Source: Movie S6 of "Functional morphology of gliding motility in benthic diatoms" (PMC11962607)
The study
The authors film and track five species of biofilm-forming diatoms, single-celled algae with rigid silica walls, on flat glass, and compare their movement with the shape of the raphe, a slit in the cell wall. They also film one species in a 3D setting.

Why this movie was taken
It is the 3D experiment. Live, unperturbed Seminavis robusta cells were left to settle for a day in a well filled with crushed cryolite, a crystal with about the refractive index of seawater. A region about 200 µm thick in the centre of the substrate was imaged under white LED light as z-stacks (20 slices, 10 µm apart, given as 2.2 fps). Each slice is coloured by depth and the stack is flattened by maximum intensity projection; the colour bar runs from 0 µm (dark blue) to 200 µm (yellow). Colour therefore reports depth, not a molecular marker. The movie opens with a title card showing a still electron micrograph of a cell. Playback is 50X, with a close-up at 20X. A clock in seconds is printed (587.4 s in the last frame); it may restart between parts. No scale bar is visible in the frames supplied.

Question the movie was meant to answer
How do individual cells move, in position, depth and orientation, within a structured 3D environment?

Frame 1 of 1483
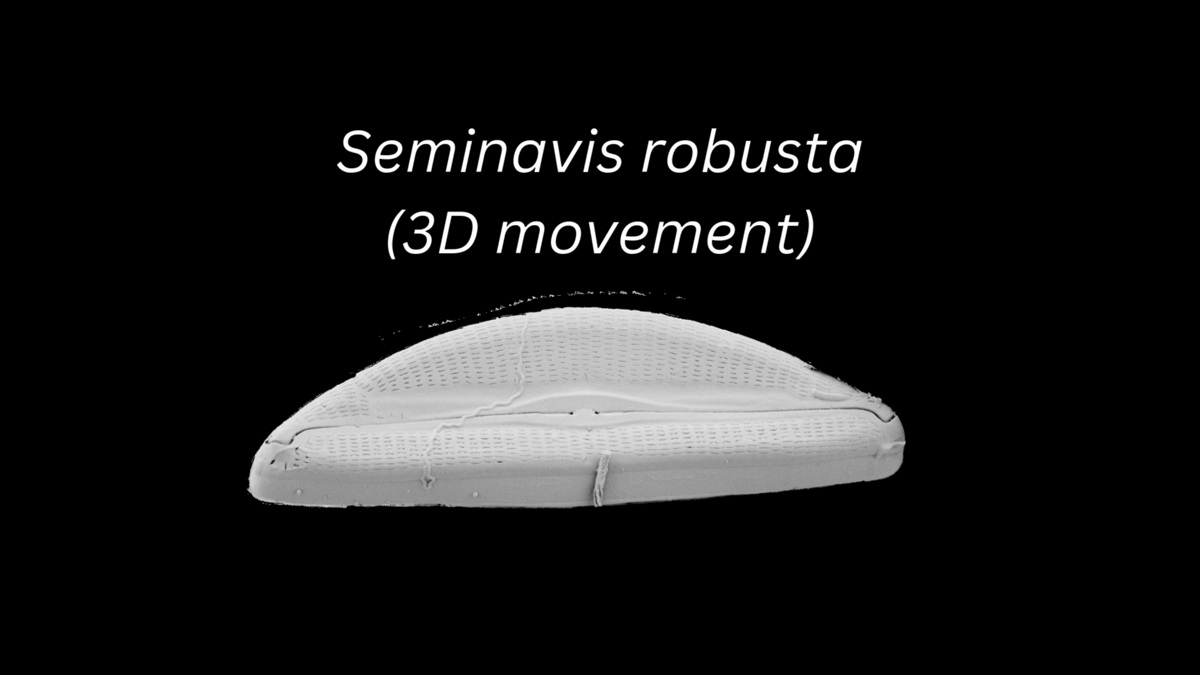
A *Seminavis robusta* cell is a single alga locked in a rigid silica wall, so it cannot crawl by changing shape and must push on its surroundings through a slit, the raphe. The micrograph shows that slit running nearly the length of the valve, interrupted midway by the solid central nodule, with its outer ends bending near the two poles. Rows of fine pores perforate the silica on either side, and smooth girdle bands lie below. The valve is half-moon shaped, with one arched margin and one nearly straight, so the raphe sits off-centre.

In raphid diatoms generally, adhesive mucilage strands leave through the raphe and stick to the substrate, while actin bundles and myosin beneath the slit are thought to pull them along, driving the cell the opposite way. Reversing that traction reverses the glide. The wavy thread crossing this valve could be dried mucilage or debris; the image cannot decide.

The experiment asks how this line of traction works among cryolite grains, where a cell can meet surfaces at many angles and must change depth and orientation. For now the system is static: this is a micrograph of a prepared cell, which shows the machinery's outlet but no motion.

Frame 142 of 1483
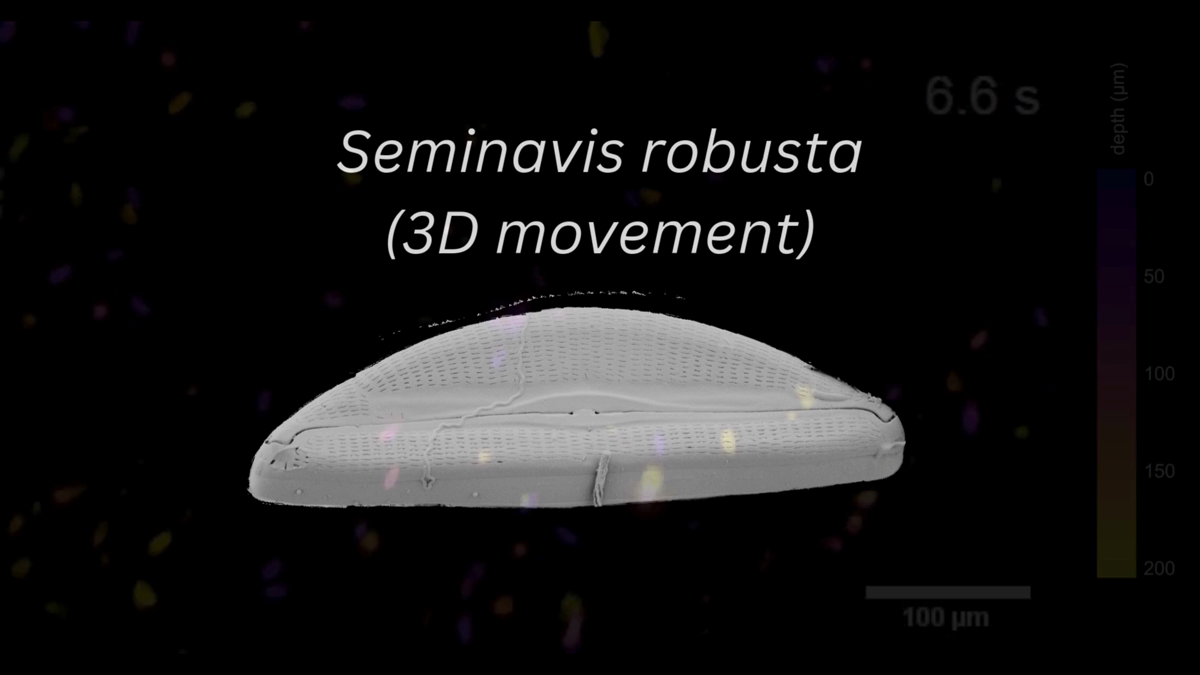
Live *S. robusta* cells now replace the fixed one. After a day of settling they occupy the pore space between the cryolite grains as a dispersed population, with depth codes running from near 0 to near 200 µm. Cells at very different depths lie close together in the projection, so neighbours here need not be touching or even sharing a surface. The grains themselves are invisible because their refractive index nearly matches seawater.

Each cell appears as a short oval or rod, roughly 10–25 µm long by the scale bar, and their long axes point in many directions. That fits cells resting on differently tilted grain faces, with the shorter profiles probably cells seen partly end-on. Cells could have reached these depths by gliding, by sinking between grains when seeded, or both.

The micrograph is only fading out, and this is the first view of the living cells (6.6 s), so it cannot yet show which of them are gliding.

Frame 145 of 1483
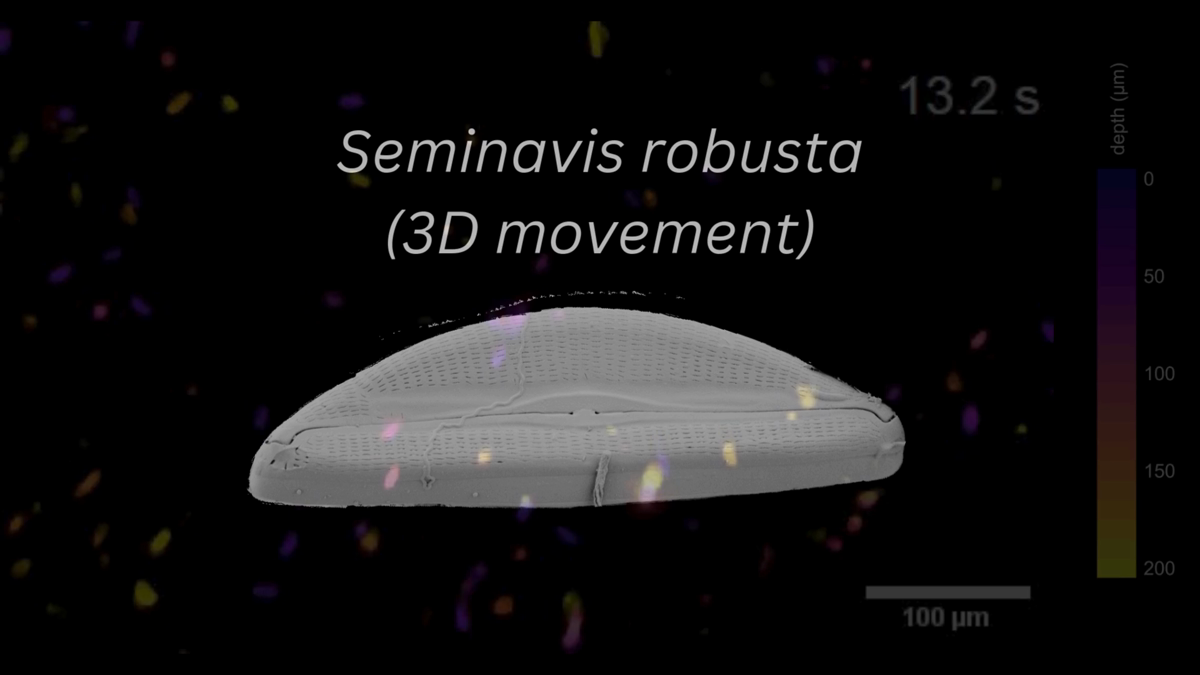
Some of the *S. robusta* cells are actively gliding through the pore space while others stay put. Over 6.6 s (clock now 13.2 s), a cell near 50 µm depth moves about 12 µm toward and partly past a stationary cell near 200 µm. Two other deep cells each shift about 7–10 µm, in different directions. Neighbours holding position rule out stage drift or bulk flow, and Brownian motion is far too weak to carry cells this large so far. Raphe-driven traction is the likely motor, at about 1–2 µm/s in projection. These are minimum speeds, since any vertical component is lost.

The cells' depth codes stay broadly the same, so the movement so far looks mainly lateral; the overlaid micrograph could hide a small depth change. Stationary cells may be pausing, wedged between grains or lacking raphe contact. The shallow cell's passage is probably not a meeting, as some 150 µm of depth separates the two.

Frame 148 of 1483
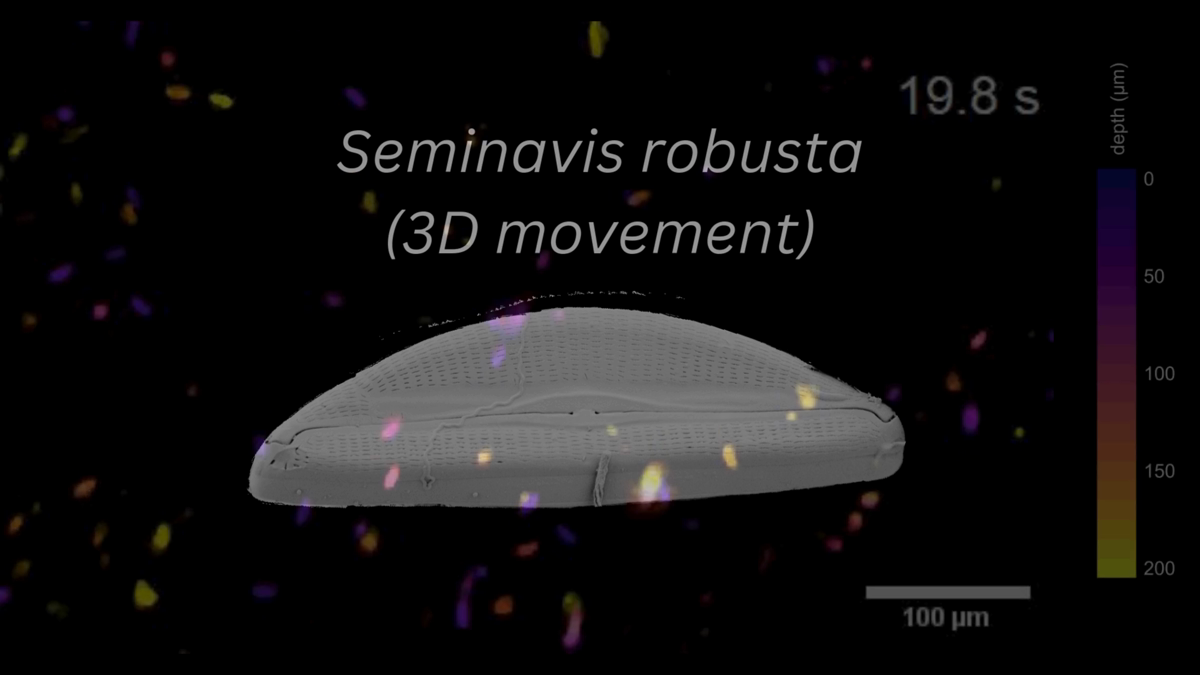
Gliding is now accompanied by turning. Near the field's upper left, a deep cell (about 150 µm) swings its long axis from oblique to nearly level while shifting about 6 µm, and a deeper neighbour also changes its outline. Differential traction along the raphe, a pivot around one attached pole, or contact with a tilted grain face could each produce this; the grains are invisible, so the cause stays open.

Other cells keep gliding. The shallow cell near 50 µm goes on past the stationary deep cell without either visibly deflecting, which supports the earlier reading that they overlap only in projection. Another deep cell covers about 13 µm in 6.6 s (clock 19.8 s), roughly 2 µm/s, again a minimum.

Many cells have still not moved, so activity remains uneven across the population. No cell clearly changes depth code, although the fading micrograph still tints those beneath it.

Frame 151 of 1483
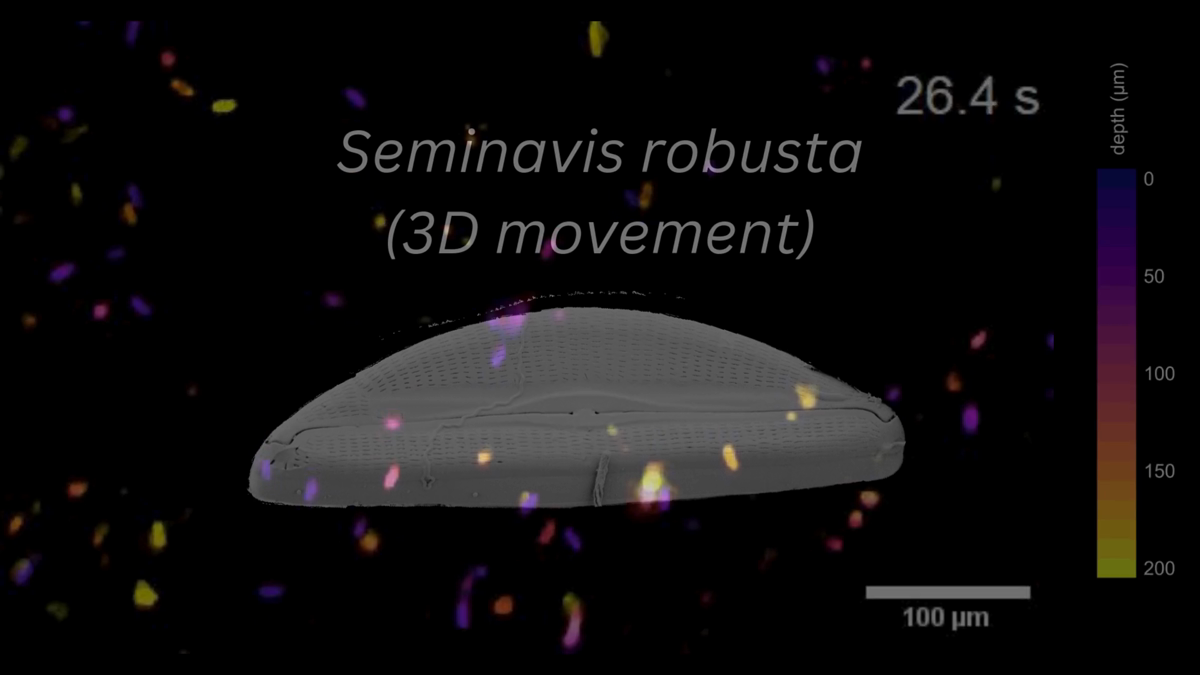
Gliding cells are now reorienting in three dimensions. One mid-depth cell (about 100 µm) shrinks from an elongated oblique profile to a short, compact one while moving only a few micrometres. A silica wall cannot contract, so the cell has most likely pitched toward the viewing axis, perhaps pivoting on one attached pole or mounting a steeper grain face.

Other cells turn in the plane. One swings from nearly level to steep while travelling about 16 µm (2–2.5 µm/s), and a deep cell swings steeply upright with little travel. The upper-left deep cell noted earlier returns from nearly level to oblique, suggesting rocking about an attachment rather than a steady turn. These differing rotations fit locally changing traction or grain contact, though the grains remain invisible.

Two shallow cells appear to glide about 15 µm in roughly opposite directions, further arguing against flow. Many others hold position and pose, and no sustained change of depth is clear.

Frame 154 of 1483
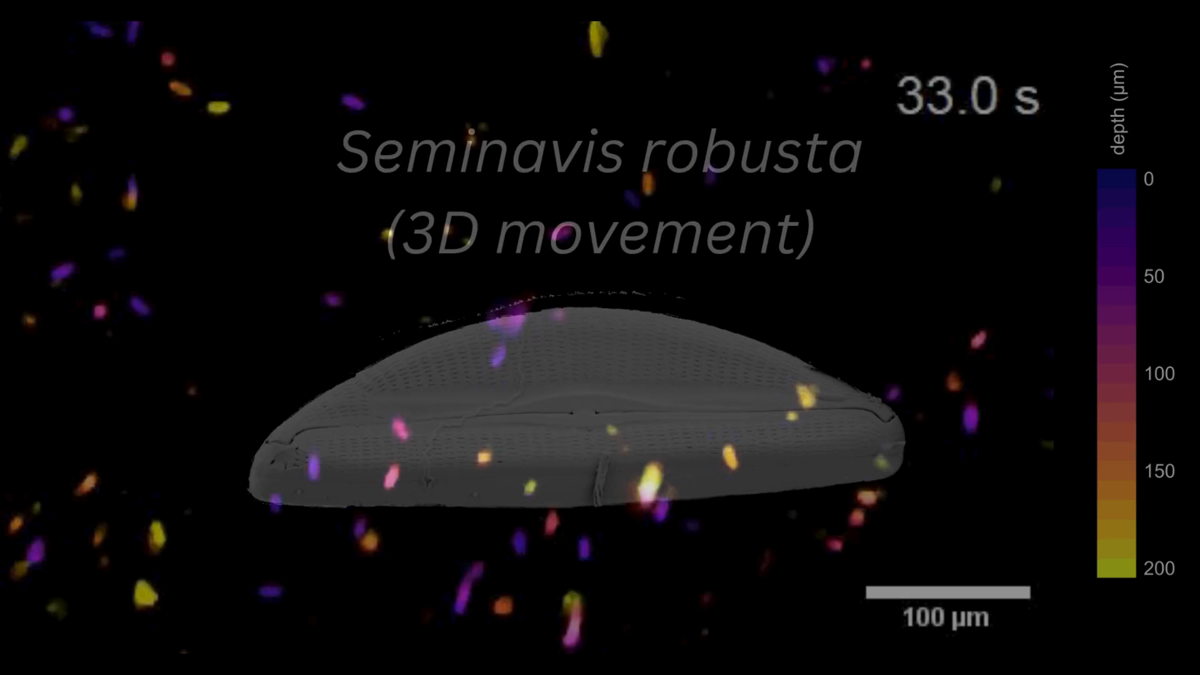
The fastest gliders now reach about 3–4 µm/s, faster than the earlier estimates, although this remains a projected minimum and assumes the nearest matching depth codes are the same cells. The clearest is a shallow cell that had overlapped a deep one near 200 µm. It pulls clear and ends about 24 µm away in 6.6 s (clock 33.0 s), while the deep cell barely shifts, so neither appears to have towed the other. Two other shallow cells travel about 15 and 20 µm in nearly opposite directions, as expected if each sets its own traction through the raphe.

A compact mid-depth cell, probably the one that shortened earlier, lengthens again into an oblique profile with little travel. The silica wall is rigid, so this supports reversible pitching about an attached region rather than a steady climb, though the attachment is unseen.

Many cells still hold position, and none shows a convincing sustained change of depth.

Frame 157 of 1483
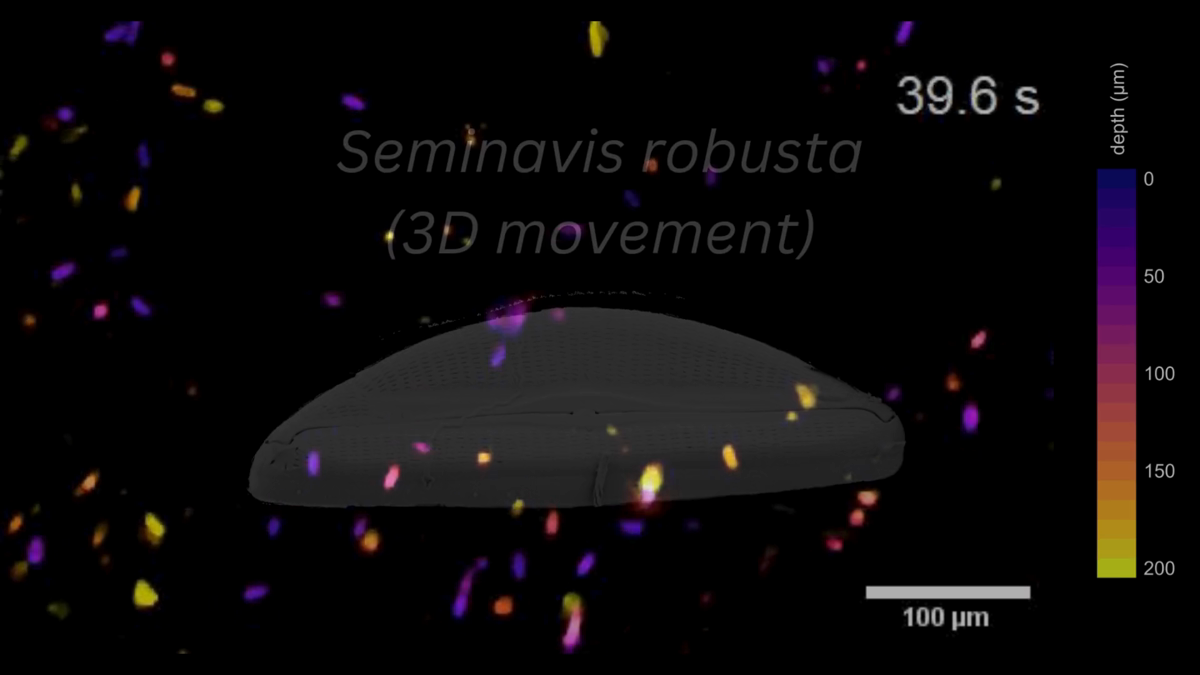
Gliding and turning are now clearly coupled. A shallow cell beside the bright deep pair travels about 20 µm in 6.6 s (clock 39.6 s; about 3 µm/s in projection) while swinging from steep to nearly level. A mid-depth cell in the centre-left covers about 17 µm and also flattens its heading, so its path probably bends as raphe traction follows a new contact line or meets a grain face.

That mid-depth cell offers the first hint of a depth change: its code shifts toward shallower values while a similar neighbour keeps both its code and its place. It may be climbing, but one interval under the fading micrograph cannot settle that.

Three other shallow cells move roughly 10–14 µm in a similar direction, but another, on the left, goes about 20 µm the opposite way, so shared drift is unlikely. Many cells still hold position, while another shallow cell enters at the top edge.

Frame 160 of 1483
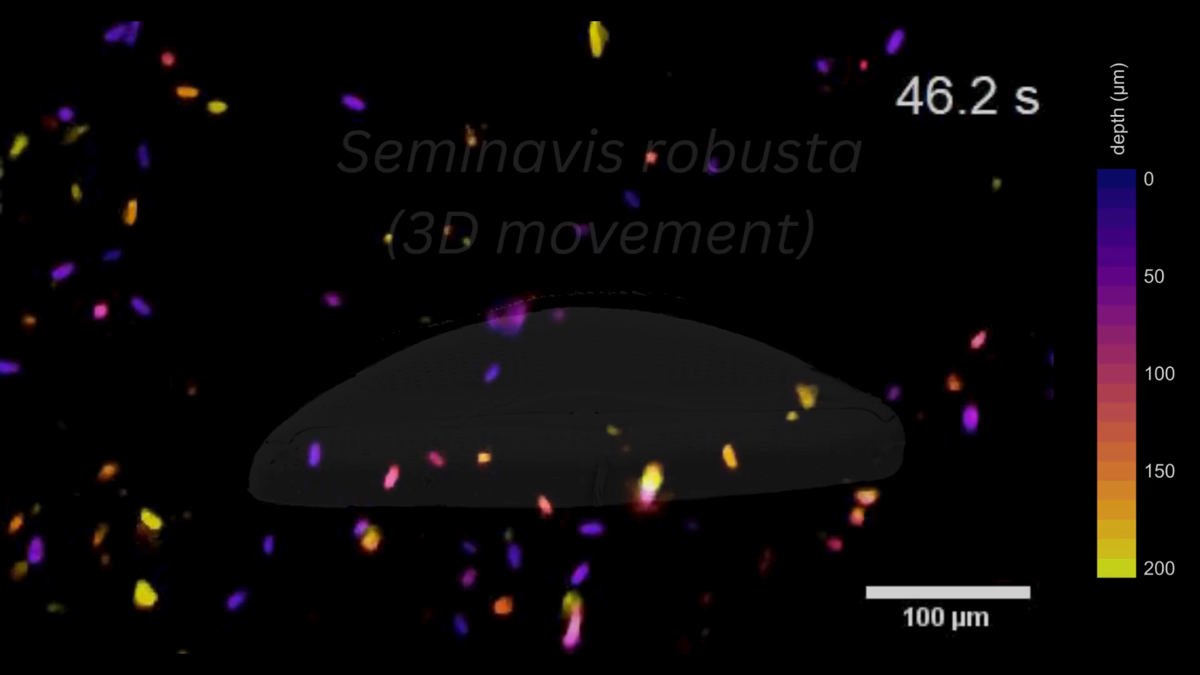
Gliding follows the cell's own long axis once a cell has turned. The shallow cell that swung level beside the bright deep pair keeps that pose and travels about 24 µm away from them in 6.6 s (clock 46.2 s; roughly 3.6 µm/s in projection), as expected if the raphe, which runs lengthwise, sets the direction of traction.

The mid-depth cell in the centre-left turns steeper again over about 11 µm, and its depth code drifts back deeper. This weakens my earlier hint of a climb: a brief rise, pitching, or projection effects are all possible.

Lower in the field, a streak longer than any single cell resolves into three separate profiles. It was probably several cells overlapping or passing, perhaps stretched by movement during the stack. Their parting suggests no lasting attachment, though individual identities are uncertain.

A deep cell nearby appears to move about 18 µm and dims, possibly nearing the limit of the imaged volume. Many others stay put.

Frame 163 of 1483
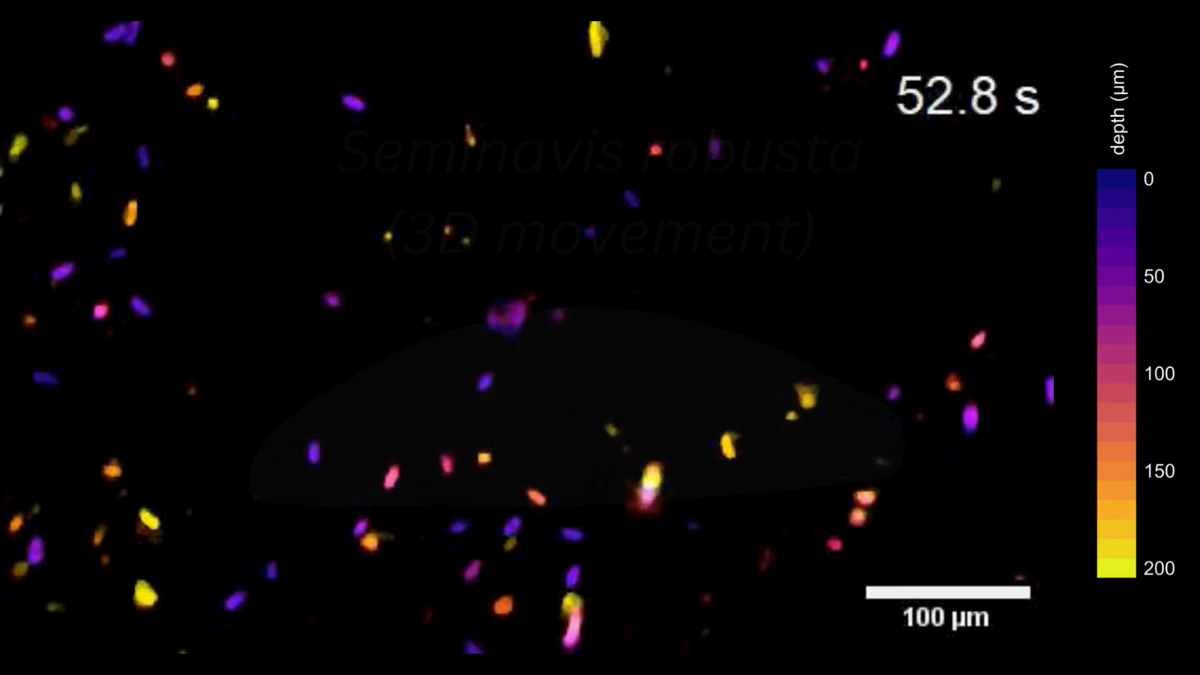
Gliders change speed and heading independently, and one is now clearly changing depth. A deep cell near the top centre, coded about 155 µm at 33 s, is near 115 µm by 52.8 s, about 2 µm/s toward shallower levels, and its profile has shortened from about 14 to 8–9 µm. A rigid cell looks like that when it pitches toward the viewing axis, so raphe traction is probably carrying it up a steep, unseen grain face.

The shallow cell that left the bright deep pair keeps the same direction but covers only about 12 µm in 6.6 s, half its previous distance, with a code perhaps one slice shallower. A slower motor or a tilted path could each explain that.

Nearby, another shallow cell glides about 18 µm past a dim deep cell and swings from steep to oblique, while the deep one barely shifts. The centre-left mid-depth cell turns steep over about 8 µm with little change of code. A cell from the left edge appears to advance about 23 µm (3.5 µm/s). The overlapping deep profiles below hold together, as do many others, so motility stays uneven.

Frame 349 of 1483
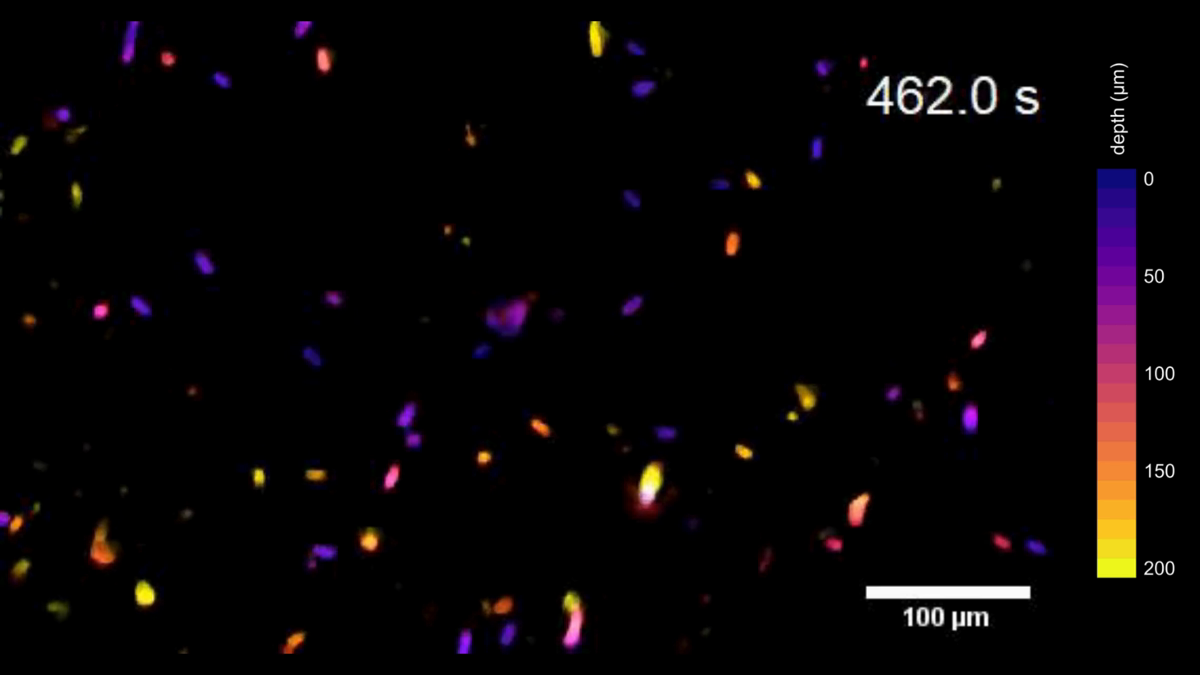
Over nearly seven minutes (clock 462.0 s), gliding carries cells through the depth of the pore space as well as sideways. A shallow cell beside the long-fixed one near the top centre goes from about 25 µm at 132 s to about 190 µm by 191 s, nearly 3 µm/s in depth, with a short, compact profile as the descent begins. Another cell there rises from about 115 to 55 µm between 271 and 304 s. Raphe traction along steep, unseen grain faces could explain both. At any time roughly 30–36 profiles belong to travellers, and about two fifths of those lie in the shallowest 40 µm.

About 27 other profiles, including the bright deep pair and several mid-depth cells toward the right, keep nearly the same place and pose throughout. Brief pausing now looks unlikely for these; they may be wedged, firmly adhered, inactive or dead. The broad, diffuse object near the centre is probably a clump or debris.

One fixed mid-depth cell is brushed by a glider of similar depth near 73 s. By 271 s a similar-depth visitor lies against it, shifts its angle for about two minutes, and is gone by 409 s. The resident barely moves, so any contact was temporary and did not pull it free.

